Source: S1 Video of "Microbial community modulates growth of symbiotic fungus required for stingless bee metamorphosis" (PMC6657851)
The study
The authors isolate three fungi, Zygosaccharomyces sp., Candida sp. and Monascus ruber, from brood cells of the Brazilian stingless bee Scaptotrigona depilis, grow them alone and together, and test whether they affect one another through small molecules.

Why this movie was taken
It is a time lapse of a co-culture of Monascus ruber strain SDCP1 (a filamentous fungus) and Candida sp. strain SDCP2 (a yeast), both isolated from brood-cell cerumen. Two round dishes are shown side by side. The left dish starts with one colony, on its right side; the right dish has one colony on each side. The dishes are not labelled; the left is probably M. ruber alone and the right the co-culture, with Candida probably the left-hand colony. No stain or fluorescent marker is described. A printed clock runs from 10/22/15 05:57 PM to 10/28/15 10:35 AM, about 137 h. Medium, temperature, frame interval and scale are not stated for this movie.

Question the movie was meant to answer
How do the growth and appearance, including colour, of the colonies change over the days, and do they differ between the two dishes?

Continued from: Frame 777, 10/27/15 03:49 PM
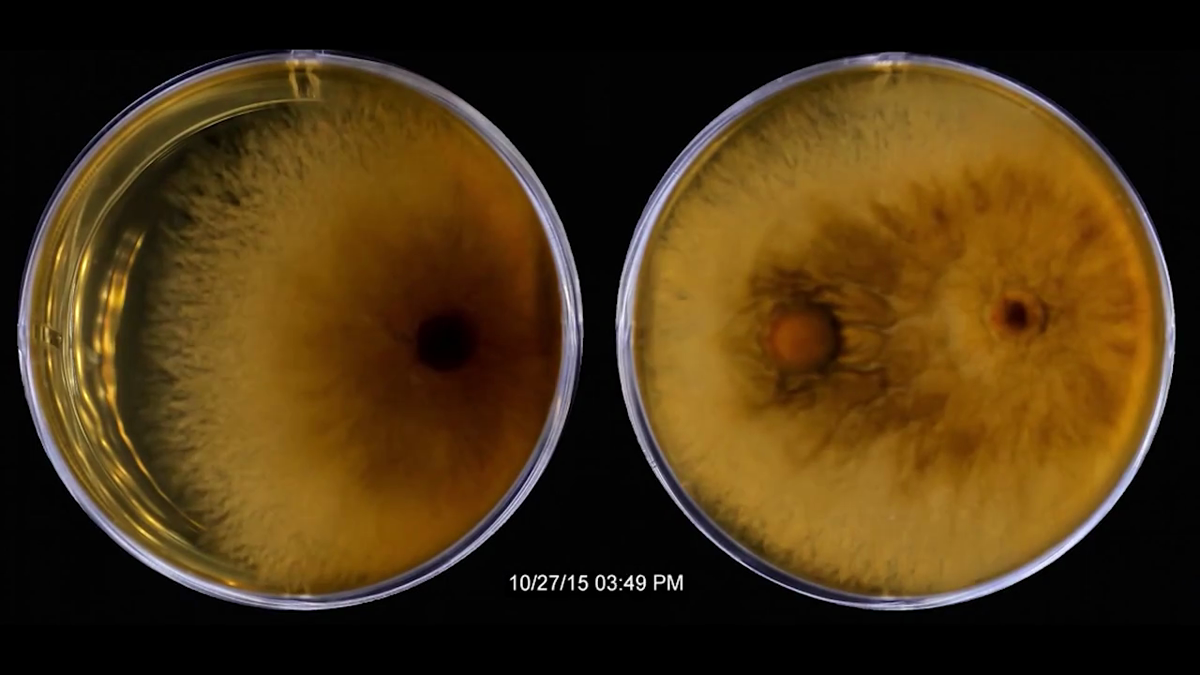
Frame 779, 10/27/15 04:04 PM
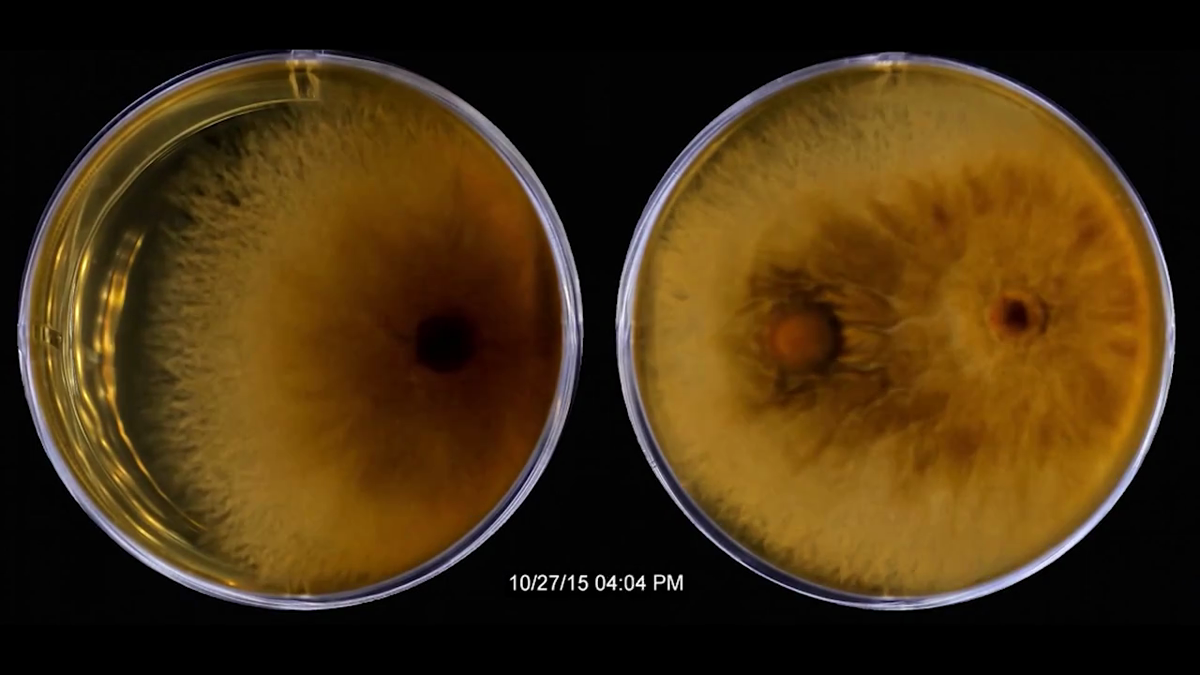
Neither fungus measurably changes in these 15 minutes, so *M. ruber* spread and the darkening around *Candida* remain processes of hours. At its recent pace the solitary front would advance less than a thousandth of the dish width, too little to see. Its hyphae are probably still extending into the open agar.

In the paired dish, the wavy strands between the yeast and the *M. ruber* centre look slightly crisper, but so does the texture of the rest of that mycelium, so this is more likely image sharpness than sudden hyphal bundling or lysis. The dark collar keeps its extent and the brownish-orange *Candida* disc keeps its outline. The collar is therefore not an abrupt collapse of either partner. Slow pigment build-up and gradual thinning of the mycelium both still fit, and the contrast between the nearly black solitary core and the small paired centre is unchanged.

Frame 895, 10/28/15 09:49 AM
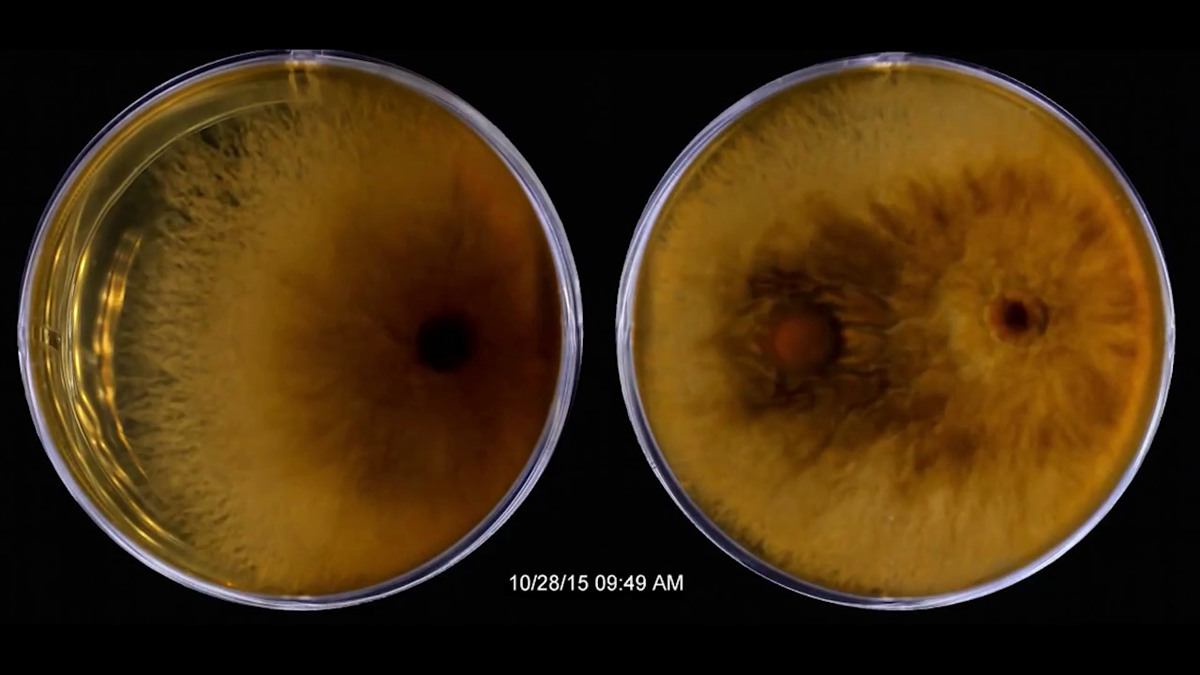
The paired *M. ruber* keeps maturing in place, with its strongest change still centred on *Candida*. Over nearly 18 hours the collar gradually darkens, its flank patches merge further, and its shading spreads a little behind the yeast. The darkest mycelium close to the yeast takes on a reddish-brown tint, whereas thinning down to bare agar should look dull olive, so pigment accumulation is now the likelier explanation. Its hue matches equally dark mycelium in the solitary dish, so the yeast may be concentrating the usual *M. ruber* pigments locally rather than causing a special one. The yeast disc itself turns darker and redder than either. In *Monascus* chemistry, orange azaphilones become red when a primary amine replaces their ring oxygen (PMC6308397), so nitrogen compounds in the yeast could redden pigment it takes up, but that is a guess. The disc keeps its outline, so its cells are not visibly dispersing.

The solitary front advances about 6% of the dish width, holding its recent pace, so nutrients or moisture have not halted tip growth. Brown deepens behind it without a comparable local collar, while the paired centre darkens and widens only slowly.

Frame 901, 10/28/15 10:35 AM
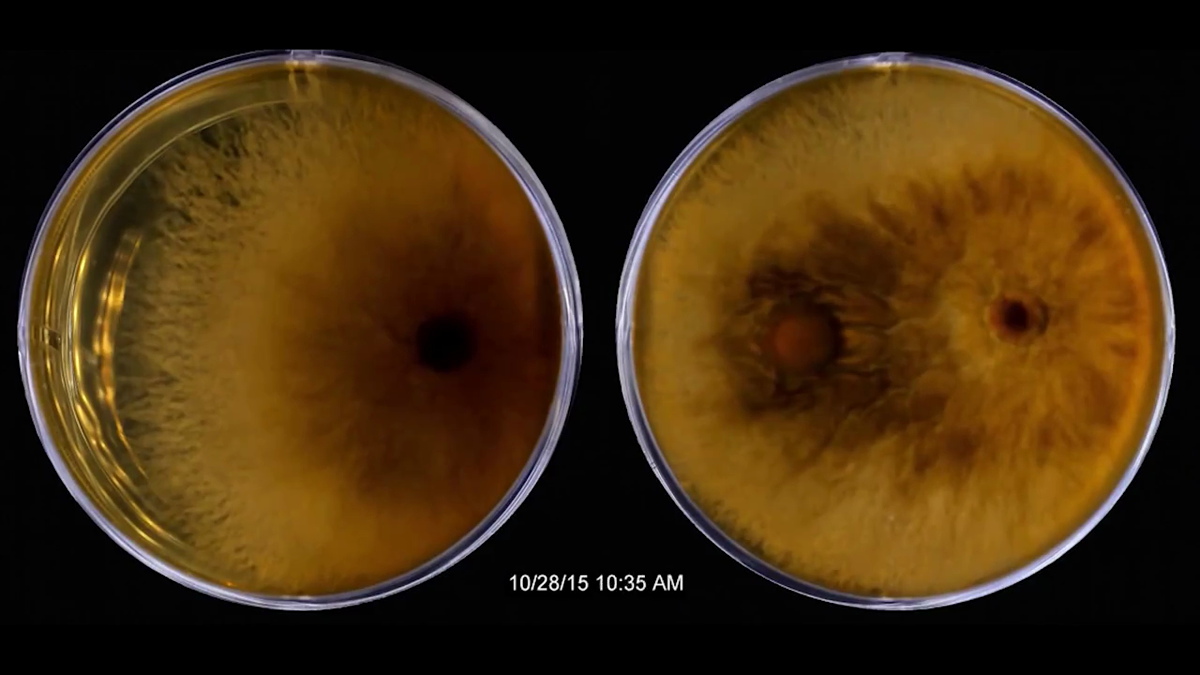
Neither fungus visibly changes in these last 46 minutes. At its recent pace the solitary *M. ruber* front would advance only about 0.3% of the dish width, too little to resolve, and pigment also builds up over hours. The slight shifts in its brown shading are no larger than frame-to-frame variation.

The endpoint still differs strongly. The paired mycelium fills nearly the whole dish and encloses an intact, reddish-brown *Candida* disc, while the solitary one leaves a crescent of open agar. *Candida* therefore did not stop *M. ruber* and probably favoured its spread. Pigment also ends up in different places: the solitary colony has a broad brown zone around a nearly black centre, whereas the paired colony has a small dark centre, weaker patches arcing around it and its darkest broad area around the yeast. Yeast viability, pigment identity and reproducibility remain untested here.

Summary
*M. ruber* spreads as tip-growing hyphae and pigments its older mycelium, while *Candida* buds mostly in place, so one partner advances and the other stays put. From small colonies on 10/22, the two *M. ruber* colonies grew at similar rates through 10/24 early morning. By 10/23 morning the yeast was opaque, with a faint halo spreading into the agar. By 10/24 early morning, before contact, the solitary *M. ruber* core had darkened clearly more than the paired one. By 10/24 07:23 PM paired hyphae bulged toward the yeast and touched it. They flowed around it during 10/25 and enclosed it by 10/26 12:42 PM, while the yeast reddened from its contact side and kept its outline. A dark collar formed around it from 10/26 and deepened through 10/28. At the end the paired mycelium nearly filled its dish, but the solitary one, still advancing at a slower pace, left open agar beyond its front.

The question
The movie answers partly. The dishes clearly differ in growth and colour. Both *M. ruber* colonies had similar flank-to-flank widths at 10/24 07:23 PM, but the paired one reached farther toward the yeast; by 10/26 12:42 PM it had enclosed it, while the solitary front remained well short of the far wall. The solitary colony formed a nearly black core with spreading brown; the paired colony kept a small, slowly widening dark centre and, by 10/27 03:49 PM and 10/28 10:35 AM, had a dark collar around *Candida*. The yeast widened by about a quarter, nearly all before contact, and turned reddish brown. The more orange look of the young solitary mycelium is not evidence of an effect, because that difference was there at the start. Cause is unresolved: colony identities are inferred, lighting varies, no dish carries yeast alone, and each condition appears once.

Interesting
1. *M. ruber* advanced about one and a half to two times as fast through and beyond the yeast's halo as the solitary colony did over open agar. Secreted nutrients, pH or volatiles may favour tip growth. The asymmetry is clear; promotion is moderately likely. Volatiles are plausible because a later paper reports that *Candida* sp. SDCP2 releases volatile alcohols that stimulate another brood-cell fungus (PMC10450959). Test with replicate dishes, heat-killed yeast, yeast-conditioned agar and a divided dish passing only volatiles.

2. Core pigmentation diverged before contact, and darkening later became strong around *Candida*. Diffusible or volatile signals may slow or relocate azaphilone build-up. The collar's hue matches equally dark solitary mycelium, which fits the usual pigments gathering there better than thinning or a special red product. The pattern is clear, the chemistry a guess. Test by mass spectrometry and pigment-gene expression sampled by position, plus microscopy of collar hyphae.

3. The enclosed yeast disc reddened from the contact side, beyond the hue of the mycelium, without visibly dispersing, and it had practically stopped widening by the time hyphae surrounded it. Its cells may absorb *M. ruber* pigment, or hyphae may invade them while the mass keeps its shape. The same later paper reports that *M. ruber* from these nests restrains this yeast through monascin, an azaphilone; the movie cannot test that, because expansion was already slowing and there is no yeast-only dish. I am sure of the direction of the colour change, not of viability. Test with sections, live/dead staining, plate counts, a yeast-only dish and a pigment-permeable membrane that blocks hyphae.

